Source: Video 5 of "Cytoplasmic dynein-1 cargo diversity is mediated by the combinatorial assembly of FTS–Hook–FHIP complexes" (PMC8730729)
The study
The motor dynein carries many cargos along microtubules. Hook proteins (Hook1, Hook2 and Hook3 in humans) are dynein adaptors that form complexes with the proteins FTS and FHIP. The authors ask whether different combinations of these proteins link dynein to different cargos, using protein-interaction mapping, purified proteins and live imaging.

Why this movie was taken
It is one of a set in which each of the three Hooks is filmed with the same early endosome marker. Live human U2OS cells transiently express GFP-Rab5B (marks early endosomes) and HaloTag-Hook2 labelled with the far-red dye JF646. Left panel: Rab5B, grey. Middle: Hook2, grey. Right: merge, Rab5B green and Hook2 magenta; overlap would look white. Spinning-disk confocal, single plane, with the two lasers triggered in synchrony by the camera; about one image every 0.5 s for about 30 s (printed clock 0.00 to 29.64 s). Scale bar 5 µm.

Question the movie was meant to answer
How does the distribution and movement of Hook2 compare with that of Rab5B-marked early endosomes?

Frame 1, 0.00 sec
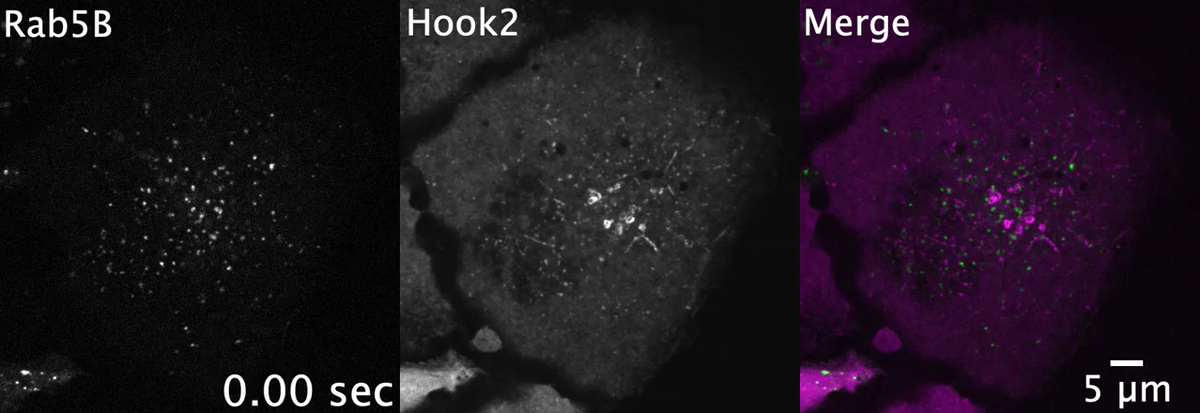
Dynein walks toward microtubule minus ends, which in an interphase cell like this mostly gather near the nucleus, but human dynein needs an adaptor to move processively and to hold a given cargo. Hook proteins fill that role: the N-terminal region engages dynein, while the C-terminal region binds FTS and FHIP, which are thought to help select the membrane. Early endosomes, marked here by Rab5B, sort newly internalised material and often alternate between pauses and short runs. If Hook2 serves them, the two markers should sit together and, more tellingly, travel together.

At the start, Rab5B marks many separate endosomes, densest in the middle of the cell and sparse toward the edge. Hook2 is distributed differently: a large pool fills the cytosol, fainter over what is probably the nucleus, and the rest concentrates in a few bright, partly ring-like clusters beside it, plus small puncta and thin, sometimes bent filaments. The clusters could be pericentrosomal assemblies or membranes, perhaps enlarged by overexpression; the filaments could be Hook2 along microtubules or on tubular membranes. In the merge, most endosomes lack matching Hook2 signal even where both crowd the same region, so association looks limited. One frame cannot show movement.

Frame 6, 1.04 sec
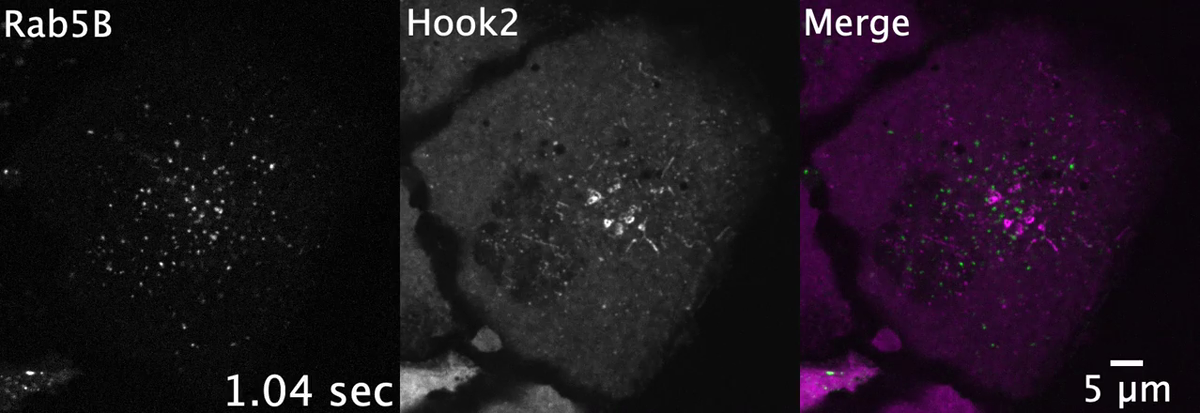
Most early endosomes are idling, staying put or jiggling slightly, as they would when tethered or confined by crowded cytoplasm between motor-driven runs. The clear exception lies in the sparse outer cytoplasm: one slightly elongated Rab5B structure becomes two, which draw roughly 2 µm apart within the second, mostly because one member moves away. Steady separation at that speed suits pulling by a microtubule motor better than diffusion. It could be endosome fission or two overlapping endosomes parting. The path runs more across the cell than toward its centre, so it does not identify dynein, and I see no matching Hook2 spot travelling with it.

Hook2's bright clusters hold their place and shape, suggesting stable assemblies or anchored membranes. Its thinner filaments are livelier: one toward the cell edge becomes longer and more hooked, which fits a flexible tubule or Hook2 shifting along a bent microtubule, though drift through the focal plane could contribute. So far, the two markers behave largely independently.

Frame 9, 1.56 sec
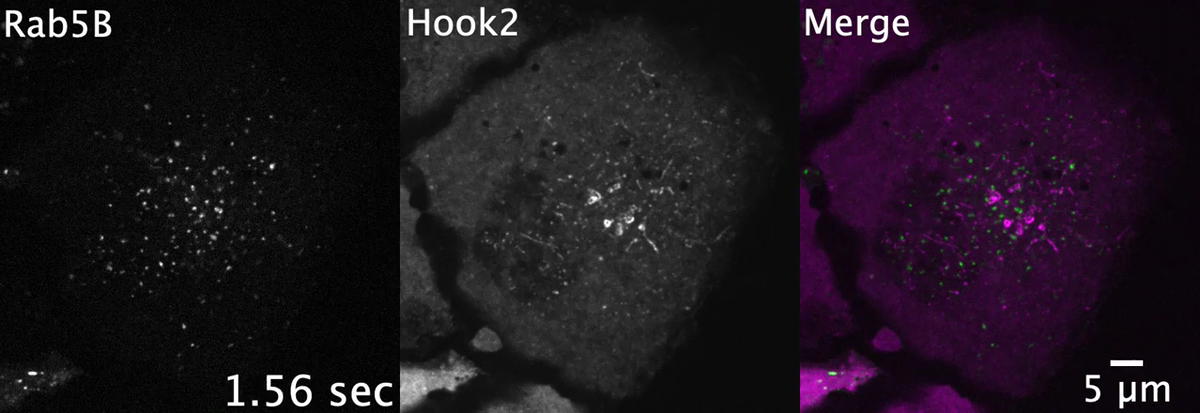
One early endosome in the sparse cytoplasm flanking the nucleus has left its pause and is heading inward. It was bright and had begun to creep forward; now its Rab5B signal is dimmer and lies about 1 µm closer to the perinuclear clusters, just behind a small neighbouring endosome. About 1 µm in half a second is fast for confined diffusion and suits motor pulling. The direction fits dynein, although microtubule polarity is unseen and some of the dimming could be loss of focus. I see no Hook2 spot with it, so an adaptor below detection, or one other than Hook2, may be responsible.

The pair that parted earlier has spread little further and looks fainter, so that run has probably slowed. Most other endosomes hold position.

Hook2's bright clusters stay put, even with endosomes beside them, suggesting neighbourhood rather than shared membrane. Over the nuclear region, a thin Hook2 line becomes more continuous, probably a tubule or microtubule-aligned array settling into the focal plane.

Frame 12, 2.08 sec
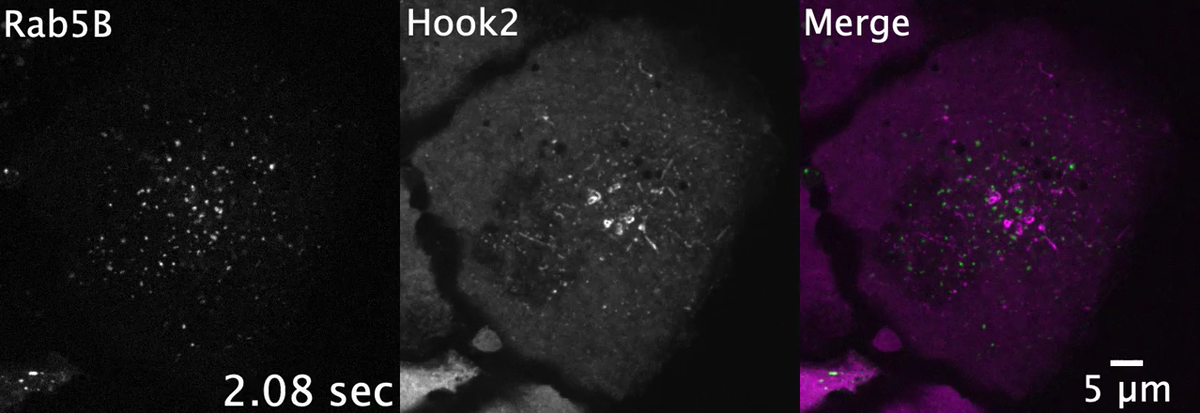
The endosome seen starting inward keeps going. Its Rab5B signal advances about another 1.3 µm and reaches the small neighbour ahead of it, so it has covered nearly 3 µm in about 1.5 s. That pace of almost 2 µm/s, held in one direction, supports pulling along a microtubule, and the inward course fits dynein; the meeting of two spots means some of the last step could be overlap. No Hook2 structure accompanies it.

Most other endosomes remain paused. A faint Rab5B structure in the lateral cytoplasm becomes drawn out without moving, as a stretched or flexing tubule would. Near the lower edge of the cell, a dim Rab5B spot appears between two sparse endosomes, either by a short hop of 1–2 µm or by a vesicle entering the focal plane.

Hook2's bright clusters remain anchored, while thin filaments near the upper and lateral edges again change shape slightly, fitting flexible tubules or bending microtubules, with focus drift possible. One small Hook2 structure brightens beside a Rab5B spot, but the markers stay offset, so proximity still does not show shared cargo.

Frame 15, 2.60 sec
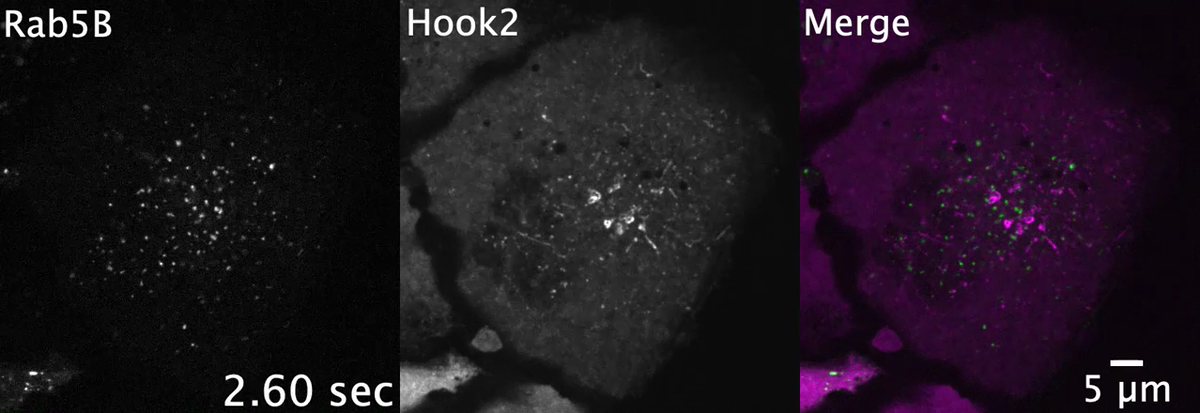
Early endosomes are again mostly paused, as tethering or crowding would produce between motor-driven runs. The one that ran inward has stopped about where it met its neighbour and is dimmer, so the run was short, or it is leaving the focal plane. Isolated Rab5B spots near the lower edge of the cell keep their spacing. In the sparse cytoplasm nearby, faint Rab5B structures are now reduced to essentially one drawn-out form; they may have merged, or one may have moved off or left focus, and a single step cannot tell.

Hook2's thin line over the nuclear region keeps its ends and simply varies in strength along its length, with a separate punctum lying about 1 µm beyond it toward the clusters. A tubule or a row of Hook2 on a microtubule, wavering through the focal plane, would look like this, and there is no sign yet that it grows. The brightest filament is still joined to one of the rounded clusters, as a tubule drawn from a larger membrane would be. The clusters keep their place and ring-like form, and no Rab5B spot moves with any of these filaments.

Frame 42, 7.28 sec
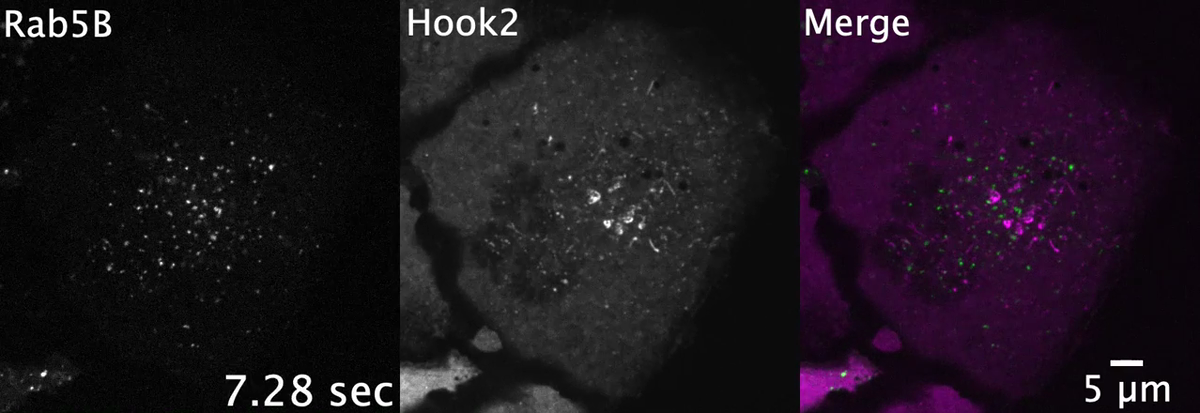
Hook2's brightest filament separates from the rounded cluster it was joined to. The bridge between them is lost within half a second, just after the last view, and by 7.28 s the filament lies free as a curved rod about 2.5 µm long, with more than 1 µm of cytosol-level signal between it and the cluster. That is what a membrane tubule breaking from its parent compartment, or losing a narrow neck, would do; a neck that merely left the focal plane would look similar.

Other Hook2 filaments reshape too, while the clusters stay anchored. The thin line over the nuclear region has broken into shorter pieces. The filament near the upper edge is straighter and roughly 2–3 µm deeper in the cell, which I cannot assign to dynein.

Most endosomes are still paused. An elongated one in the lateral cytoplasm keeps its place and orientation throughout, as a tethered tubular endosome would. Near the lower edge, the faint drawn-out structure stays within about 1 µm but alternates between one spot and two, which weakens my merger suggestion. None of the changed Hook2 filaments carries a matching Rab5B signal, so the markers still behave mostly independently.

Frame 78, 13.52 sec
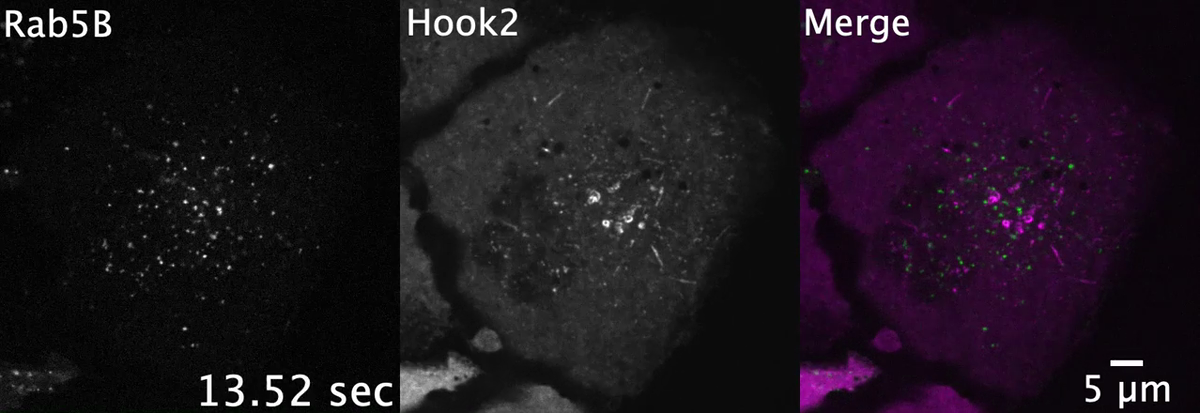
Hook2 now occupies more, and straighter, thin processes, consistent with tubular membranes being stretched along microtubules. The filament that came free beside the clusters first shrank to under 2 µm by about 10.4 s, then lengthened to a nearly straight 3.5 µm. Another points toward the cell edge, and one in the upper cytoplasm goes from bent to straight over about 2.6 s without disappearing. Tension from a motor pulling a membrane tubule would straighten it like this; Hook2 loading onto an existing microtubule, or a filament tilting into focus, is still possible. The clusters stay anchored.

Most early endosomes remain paused, including the elongated one in the lateral cytoplasm, now in place for over 6 s. Two Hook2 filaments meet endosomes end-on: the lengthening one reaches a Rab5B spot that was already waiting there, and the inner end of the upper one comes to lie on another stationary endosome. Neither endosome came in with its filament, and Rab5B does not extend along either shaft, so these are probably chance or brief contacts rather than early endosomal tubules. Carriers of another pathway, perhaps ER-to-Golgi traffic, are a guess this movie cannot test.

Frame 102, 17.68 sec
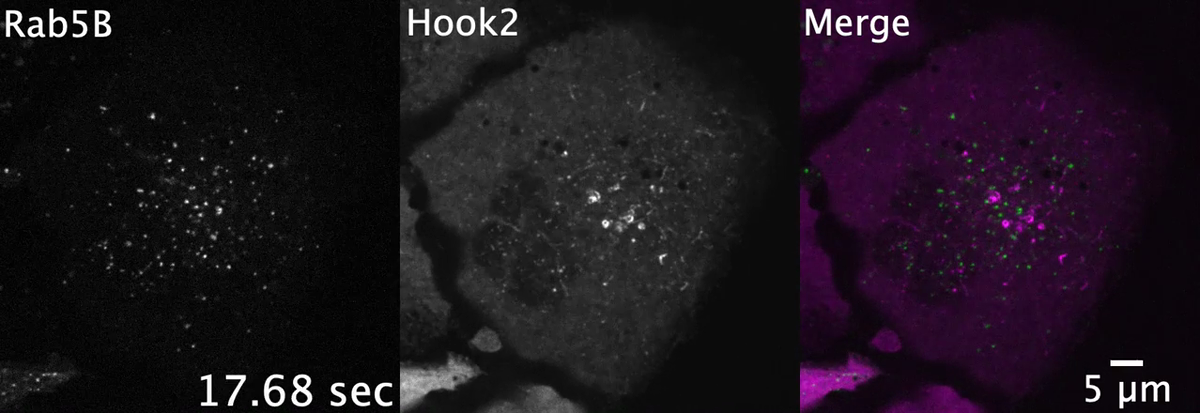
Hook2's stretched process beside the clusters draws up again, so the stretching was reversible. It reaches nearly 4 µm at about 14.6 s, then bends at its inner end by 15.60 s; over the next 2 s its tail shortens until a bright, compact hook about 2 µm long remains at 17.68 s. Its total Hook2 signal does not fall while its peak rises, so material is gathering, as when a membrane tubule recoils after a motor or tether lets go. Microtubule depolymerisation, Hook2 unbinding or loss of focus should instead cost signal. Another Hook2 structure, beside the nucleus, slides about 3 µm around a round, Hook2-free organelle and becomes compact, ending some 2 µm nearer the clusters, possibly by dynein; no Rab5B moves with it.

The endosome touched by the process parts from it: after about 14 s it moves a further 1–1.5 µm outward while the process pulls back, so the contact did not couple them. Most early endosomes remain paused. In the upper cytoplasm a bright one sets off toward the cell centre at about 16.6 s without a Hook2 partner, and in the lateral cytoplasm a faint, drawn-out Rab5B signal gives way to one compact spot. The Hook2 clusters stay anchored.

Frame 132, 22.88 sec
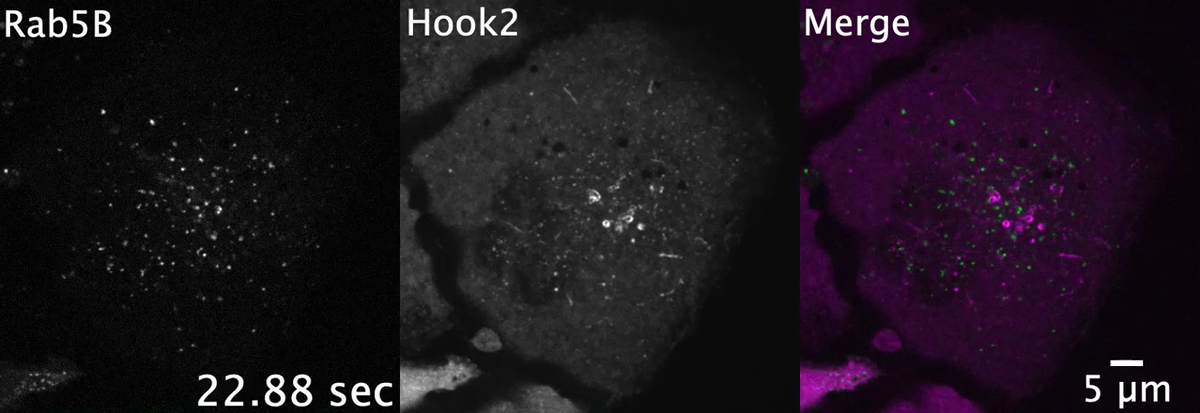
Hook2's process beside the clusters stretches out again near where it drew up, so the shortening was not final disassembly. The short hook of 17.68 s is already a longer curve by 20.28 s, becomes angular, and straightens to about 3–4 µm by 21.84 s, holding that form. It now points roughly 60° away from its earlier axis. A flexible membrane tubule pulled along a different track would turn like this; Hook2 on a single microtubule would need the whole filament to swing. An upper filament also goes from bent to straight over 1–2 s, which argues against a one-off focus artefact. The clusters stay fixed.

Most endosomes remain paused, but the bright one in the upper cytoplasm continues inward until about 19.8 s, some 2.7 µm in all at nearly 0.9 µm/s, as a motor-pulled endosome would; no Hook2 signal travels with it. In the lateral cytoplasm, a drawn-out Rab5B structure at 20.28 s soon fades into faint spots, and a nearby faint pair becomes one brighter spot by 22.36 s, perhaps by fusion or tubule retraction. That spot lies near the outer end of the stretched Hook2 process but stays offset and compact, so proximity, not shared membrane, remains the simpler reading.

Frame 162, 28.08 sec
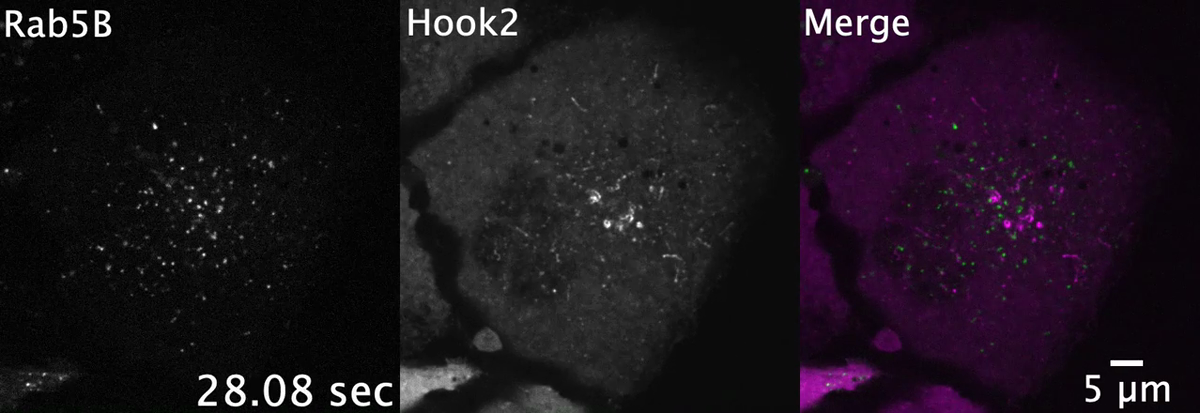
One early endosome now makes the clearest run so far. A bright Rab5B spot in the upper cytoplasm leaves its pause at about 23 s and travels some 5 µm toward the perinuclear region by 27 s, at about 1.2 µm/s, drawing out along its path as it goes. Directed, inward and sustained, this is what dynein pulling on an endosome would produce, although microtubule polarity is unseen. No Hook2 spot goes with it, and the nearest Hook2 filament shifts the other way, so its adaptor is probably not Hook2. Over the nuclear side, an elongated endosome glides about 3.5 µm in 4 s, across the cell rather than clearly inward.

Hook2's process beside the clusters stays mostly straight, shortening slightly and beginning to kink by 28.08 s. A beaded, curved Hook2 thread below it was already present; it swings until, by 26 s, its upper end meets the outer end of the process, so the two look joined. The clusters stay anchored.

Most other endosomes remain paused. The lateral Rab5B spot becomes drawn out or double by about 25.5 s, then more compact with a faint tail, all within about 1 µm, which weakens my fusion suggestion and favours one tubule-bearing endosome or close neighbours. It sits near the Hook2 filaments without sharing their outline.

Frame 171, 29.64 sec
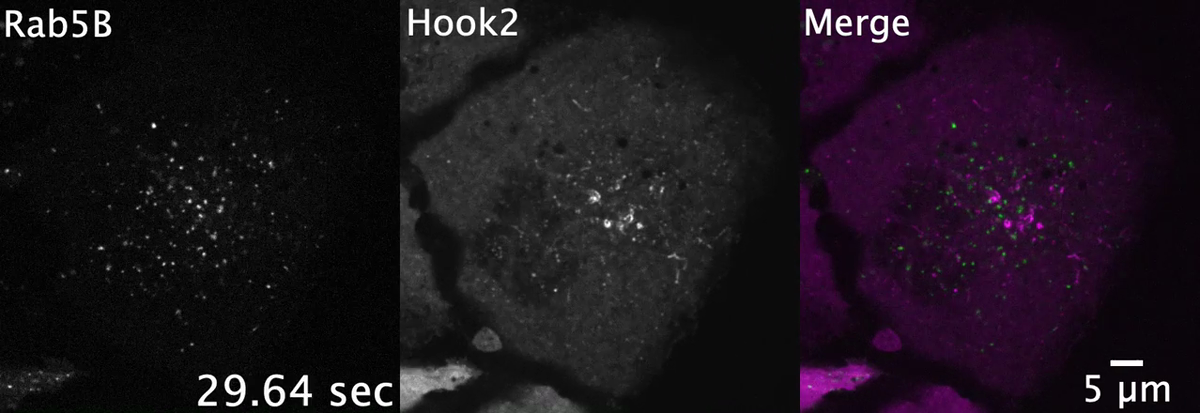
Hook2's process beside the clusters slackens rather than disappears. Its nearly straight form has become an arch by 28.60 s, and by 29.64 s it is a shorter, kinked rod of about 2 µm with dimmer signal, still in the same place; the beaded thread below it now stands almost upright beneath its outer end. Partial loss of a motor's or tether's hold would let a tubule buckle like this, with some tilting out of focus possible because signal also falls. The clusters remain anchored to the end.

Most early endosomes stay paused. The lateral Rab5B structure becomes more drawn out again, beside the Hook2 thread but not along it, supporting one tubule-bearing endosome. Near the lower edge, a small elongated one shifts roughly 1 µm in 1.5 s, across the cell rather than clearly inward; motor pulling is plausible, but dynein cannot be identified.

I see no matching Hook2 run. Over 30 s, Hook2 differs from Rab5B endosomes in distribution and movement, and the endosomes that did run carried no visible Hook2, making it an unlikely main adaptor for them here; overexpression and a single plane could hide weak or brief association.

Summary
Dynein needs an adaptor such as a Hook to run processively and hold a given cargo, so a true endosome adaptor should sit on Rab5B endosomes and travel with them. From 0.00 s, Rab5B marked scattered endosomes, while Hook2 filled the cytosol and concentrated in perinuclear clusters, puncta and thin filaments. Most endosomes stayed paused, but three ran inward: nearly 3 µm by 2.08 s, 2.7 µm at 16.6–19.8 s, and 5 µm at 23–27 s, at roughly 1–2 µm/s. None carried visible Hook2. One lateral endosome reshaped repeatedly within about 1 µm, probably as a tubule-bearing endosome.

Hook2's clusters stayed within about 0.6 µm, but its filaments remodelled. One came free of a cluster at about 3 s, stretched to nearly 4 µm by 14.6 s, drew up into a bright hook by 17.68 s, straightened again along a new axis by 21.84 s and was kinking from 28.08 s. A membrane tubule under intermittent motor tension explains this best, because the hook kept the signal of the stretched form. Hook2 on bending microtubules remains possible.

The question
Hook2 and Rab5B endosomes differ in both distribution and movement. About 4% of Rab5B spots lay on clear Hook2 signal, no more than when one channel was shifted (about 5%). The same measure gave 44% for Hook1 and 62% for Hook3 in the study's companion movies, so it can find an endosomal Hook. Hook2 structures did move, about as many inward as outward, but Rab5B lay on them no more often than by chance. Two Hook2 filaments touched endosomes end-on at 12.5–14 s, then parted without moving together.

The movie answers clearly for the overall mismatch and fairly well for co-transport, though few endosomes ran. Overexpressed Hook2 with a cytosolic background could hide a few adaptor molecules on an endosome. One cell cannot exclude a minor role or show that dynein drives Hook2's movement. In cells Hook3 has been reported to prefer FHIP1B, whose predicted Rab5 site could link it to early endosomes, and Hook2 to prefer FHIP2A, yet purified Hook2 can also bind FHIP1B [PMC11996680]; cellular context may decide.

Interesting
1. Hook2's filaments lengthen, bend and draw up within seconds. They are probably Rab1 tubules of the early secretory pathway (fairly confident): in the companion movie with Rab1A, 43% of Rab1A spots lay on Hook2 against 4% when shifted, and tubules carried both. Rab1 marks a dynamic network of narrow pre-Golgi tubules, and pre-Golgi elements move on microtubules at about 1 µm/s with dynein [PMC6182704]. Film Hook2, Rab1A and microtubules together, then inhibit dynein or kinesin, since the movement goes both ways.

2. Hook2's clusters keep their place, but some change outline: one beside the nucleus is angular at 2.08 s and a rounder ring at 22.88 s. They could be Golgi-area membranes, since endogenous Hook2 is found at the centrosome and Golgi [PMC6400558], or assemblies caused by overexpression (low to moderate confidence). Tag endogenous Hook2, add centrosome and Golgi markers, and test turnover by photobleaching.

3. One lateral Rab5B structure alternates between compact, drawn-out and double forms without travelling far (about 20–30 s). Opposing motors might stretch an anchored sorting endosome, though close neighbours could look alike (low to moderate confidence). Faster volumetric imaging with a sorting-tubule marker such as SNX1, with and without dynein or kinesin inhibition, would test this.

